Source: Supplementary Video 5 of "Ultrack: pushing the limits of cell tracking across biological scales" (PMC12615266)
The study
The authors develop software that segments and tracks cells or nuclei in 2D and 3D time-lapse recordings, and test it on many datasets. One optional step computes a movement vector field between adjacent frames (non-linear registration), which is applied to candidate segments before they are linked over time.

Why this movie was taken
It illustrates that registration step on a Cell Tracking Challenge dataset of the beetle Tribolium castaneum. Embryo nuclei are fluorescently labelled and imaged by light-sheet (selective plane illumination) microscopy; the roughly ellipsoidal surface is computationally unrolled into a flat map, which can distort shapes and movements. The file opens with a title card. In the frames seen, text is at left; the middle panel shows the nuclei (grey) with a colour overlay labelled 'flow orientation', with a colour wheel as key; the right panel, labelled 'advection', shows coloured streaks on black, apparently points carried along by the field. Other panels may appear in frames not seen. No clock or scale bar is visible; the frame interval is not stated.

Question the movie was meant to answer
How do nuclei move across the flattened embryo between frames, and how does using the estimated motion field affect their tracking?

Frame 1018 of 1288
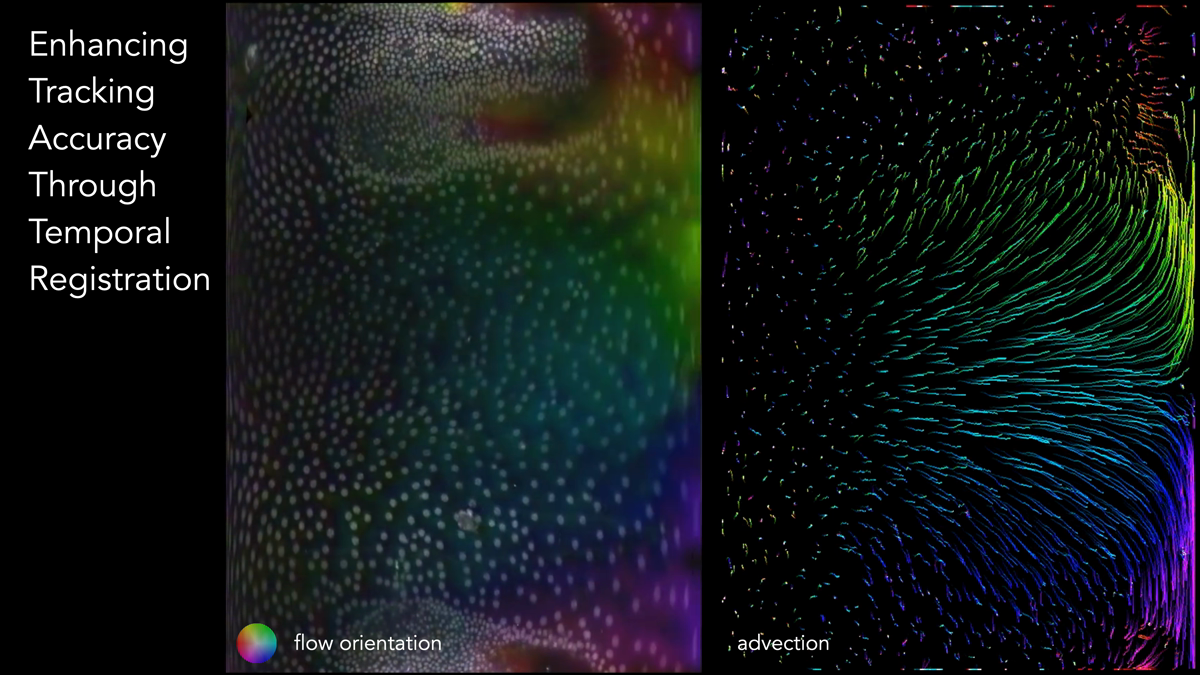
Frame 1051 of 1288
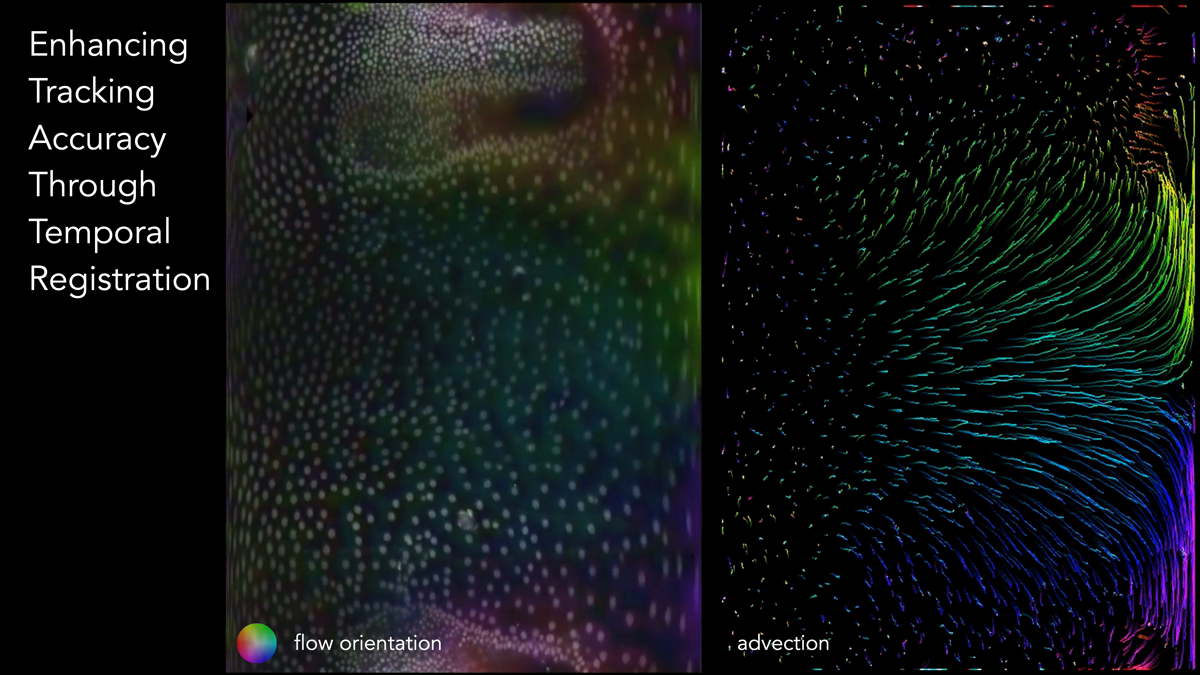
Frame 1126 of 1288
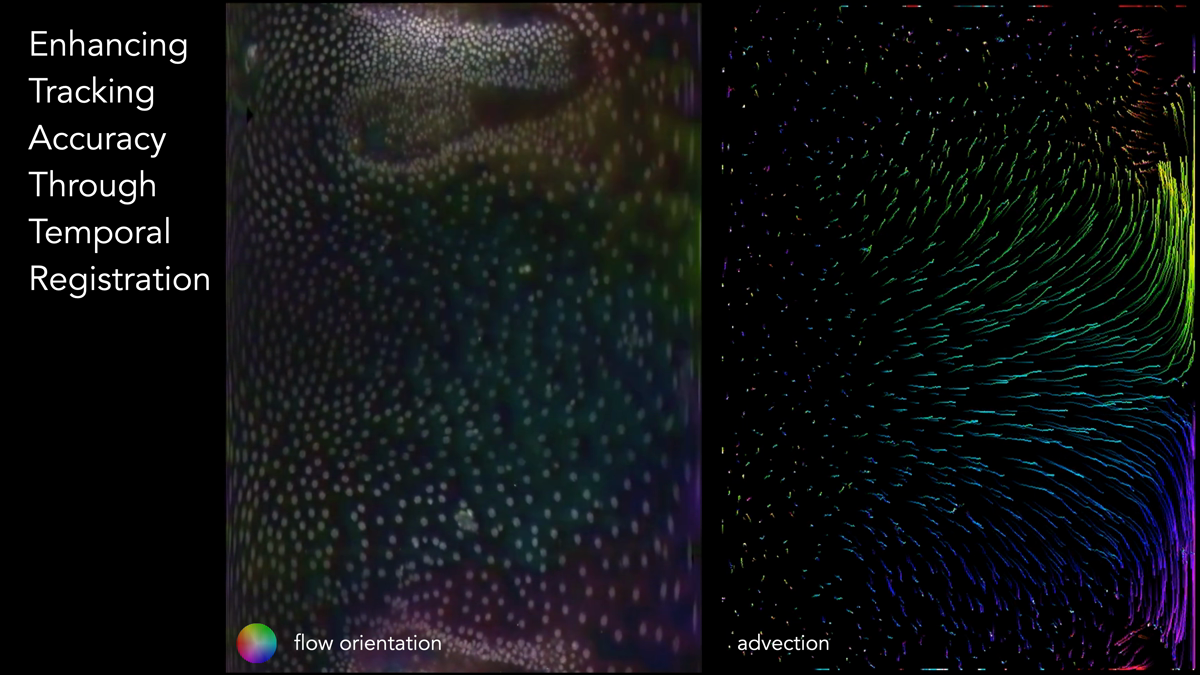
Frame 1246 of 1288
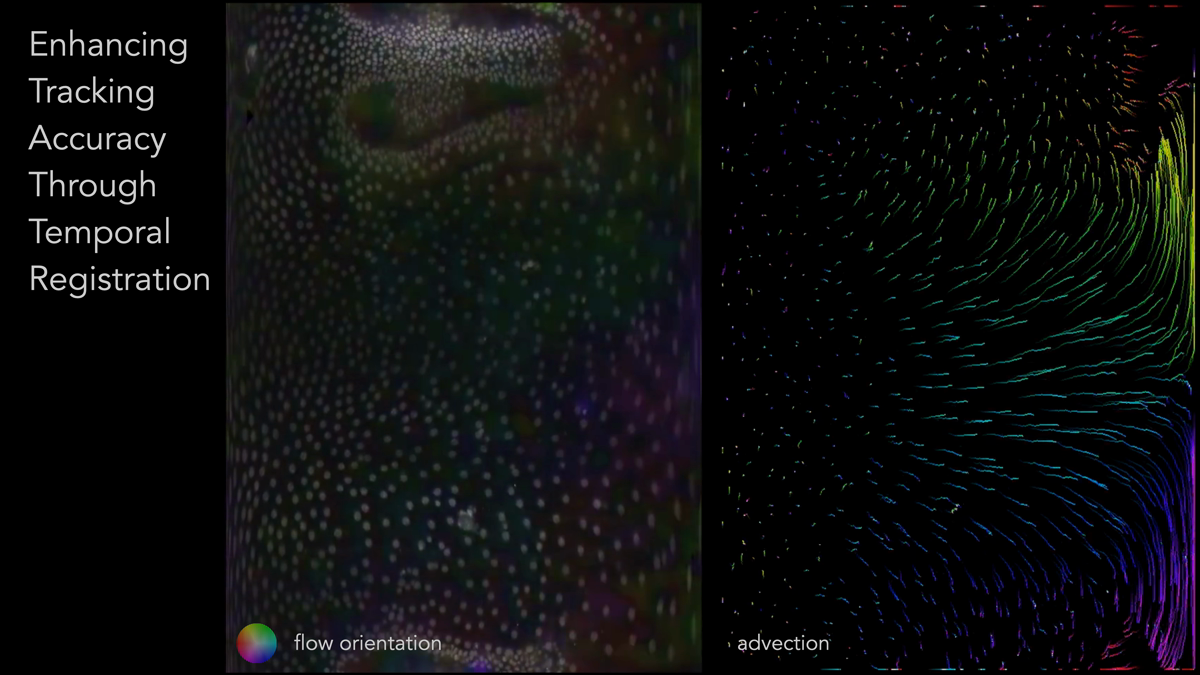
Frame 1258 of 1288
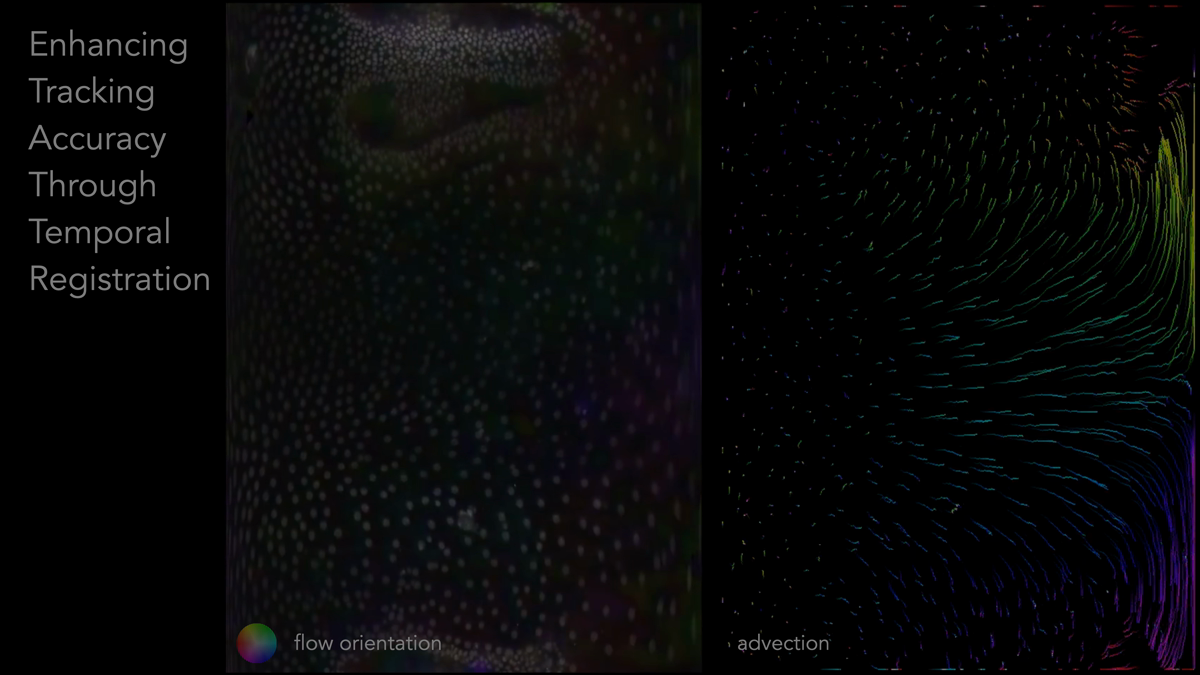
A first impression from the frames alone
Rim closure outlasts the poleward glide, suggesting a change of driver. Seen: the axial glide falls to about a tenth of its peak, yet nuclei beside the flank still move toward it and back from the pole, the rim sharpens and the crowded edge retreats. Inference: an early phase dominated by pull over the pole gives way to local rim-driven closure, perhaps by a contractile edge. One driver for both motions should make them fade together.

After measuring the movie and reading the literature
Beetle membrane window keeps closing as flow slows
In one beetle embryo the outer covering sheet nearly stops sliding toward the rear end while the edge of its closing window keeps moving at about its earlier speed, which fits the known closure of this window and does not show that a new force has taken over.

What could not be done comes first: ablation, myosin imaging and 3D speeds, which the claim about drivers needs, are not available from this file, and no second embryo at this stage was found. Everything rests on one embryo in a distorted map.

The sparse sheet is the serosa, spreading over the posterior pole (right edge) and closing ventrally over the crowded germ rudiment; the curved rim is the edge of the serosal window (established knowledge matched to).

The observation is real but depends on the measure. In fixed map regions, axial flow runs at 2.24 px per data frame, surges to 5.28 and ends at 0.49, 9% of peak and 22% of plateau. All 4 of 4 rim segments end at 77-110% of their plateau. The anterior sheet moves at most 0.03 px/frame, so drift or roll is not the cause.

Three measurements narrow this. After the surge, only the 2 upper-flank segments of 4 decay more slowly than the sheet; the lower two decay at 2.9-3.2% per frame against 3.3% for the sheet. By nucleus, 43 of 44 upper-rim nuclei but only 16 of 23 lower-rim nuclei keep more speed than the axial median. And when the same material is followed back, posterior rim and axial sheet fall about equally against plateau (56-69% and 59%). The first reader's refuting condition is thus met on one flank in the late phase. The burst peaks together in axial sheet, pole side and upper posterior rim (idx 157-161), so these are not separate phases there.

A change of driver is not shown. Sheet flow depends on rim length, rim speed and local stretch, so one driver need not give one time course. I tested rim shrinkage: the drawn rims shorten 14-16% over idx 172-203, too little alone, though length times rim speed gives about 0.5, near the axial 0.43-0.48; from the peak onward it falls short (0.19 predicted, 0.09 seen). Geometry is therefore plausible, not proved, and a rim contribution remains open.

Such a contribution is already published: Jain et al. (PMC7645651) found a myosin cable at this rim, present from soon after epiboly starts, peaking at window closure under rising tension, and no closure in zen1 knock-downs lacking it. That suggests gradual build-up rather than a late switch. They also list condensation, yolk, vitelline attachment and crawling as possible forces.

The Ultrack paper does not treat this. Verdict: a real kinetic difference inside a known process; only the regional speed numbers are left as new.

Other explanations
1. Late closure taken over by a contractile rim (~30% as the main cause of the different fade times). For: 4 of 4 rim segments end near plateau while axial regions do not; shrinkage alone is too small; in other embryos a myosin cable under rising tension lines this rim, and zen1 knock-downs lacking the cable do not close. Against: 0 of 4 segments accelerate clearly over plateau; 2 of 4 decay with the sheet late; the published cable appears soon after epiboly starts and is under tension at Stage 1, so it is not a late switch.
2. Map distortion or comparing different material (~15%). For: in the same-material comparison posterior rim and axial fall about equally against plateau. Against: the scale of a fixed region cancels in its own ratio; anterior rims are far from the pole edge. Overlay fading does not set the speeds because flow used high-passed grey.
3. Roll or drift (<5%). Against: anterior sheet at most 0.03 px/frame.
4. Pull by the condensing germ rudiment, yolk, vitelline attachment or serosal crawling: not excluded; listed as possible force sources in the literature.
The decisive tests, late rim ablation with the sheet watched and the reverse during the burst, plus 3D speeds, cannot be run on this file.

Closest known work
Nearest: PMC7645651 (opened), Jain et al. 2020. Same: Tribolium serosa passing over the posterior pole and closing ventrally, followed by nuclear and cortical cartographic projections; margin lengthens to the pole then shrinks to zero; rim myosin cable peaking at window closure with rising tension; solid-like dorsal serosa and fluid-like rim; no closure without the cable in zen1 RNAi. Differs: in the passages read I did not see rim and axial speeds compared over time by region. Its supplementary figures were not seen.
PMC6794076 (opened), Fog signalling. Same: margin lengthens in stages 1-3 and shrinks in stages 4-5, anterior/posterior differences in cells leaving it, supracellular actin cable. Differs: no such speed comparison in the passages read.
PMC13569860 (opened): same morphological sequence; data resource, no such kinetics in the passages read.
PMC6047830 (opened): says serosal closure appears to involve an actomyosin cable; focuses on amnion and germband.
Münster et al. 2019 (vitelline attachment) was searched for but not found in the open set.
Left as new: only the regional speed numbers in one embryo.

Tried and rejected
First optical-flow run gave no output; replaced by a check. Automatic rim finding by nuclear density jumped between edges at most columns and was not used for speeds. Rim shrinkage as the main explanation was tested with advected hand-drawn lines and weakened: 14-16% shortening against roughly halved axial speed. Roll and drift rejected. My first draft said the result was mainly one-sided; against plateau it holds on all 4 segments, but in the late decay test on only 2 of 4, so both are now given. Frames after file frame 1240 (fade-out) left out. Rates are per data frame because no clock is visible.

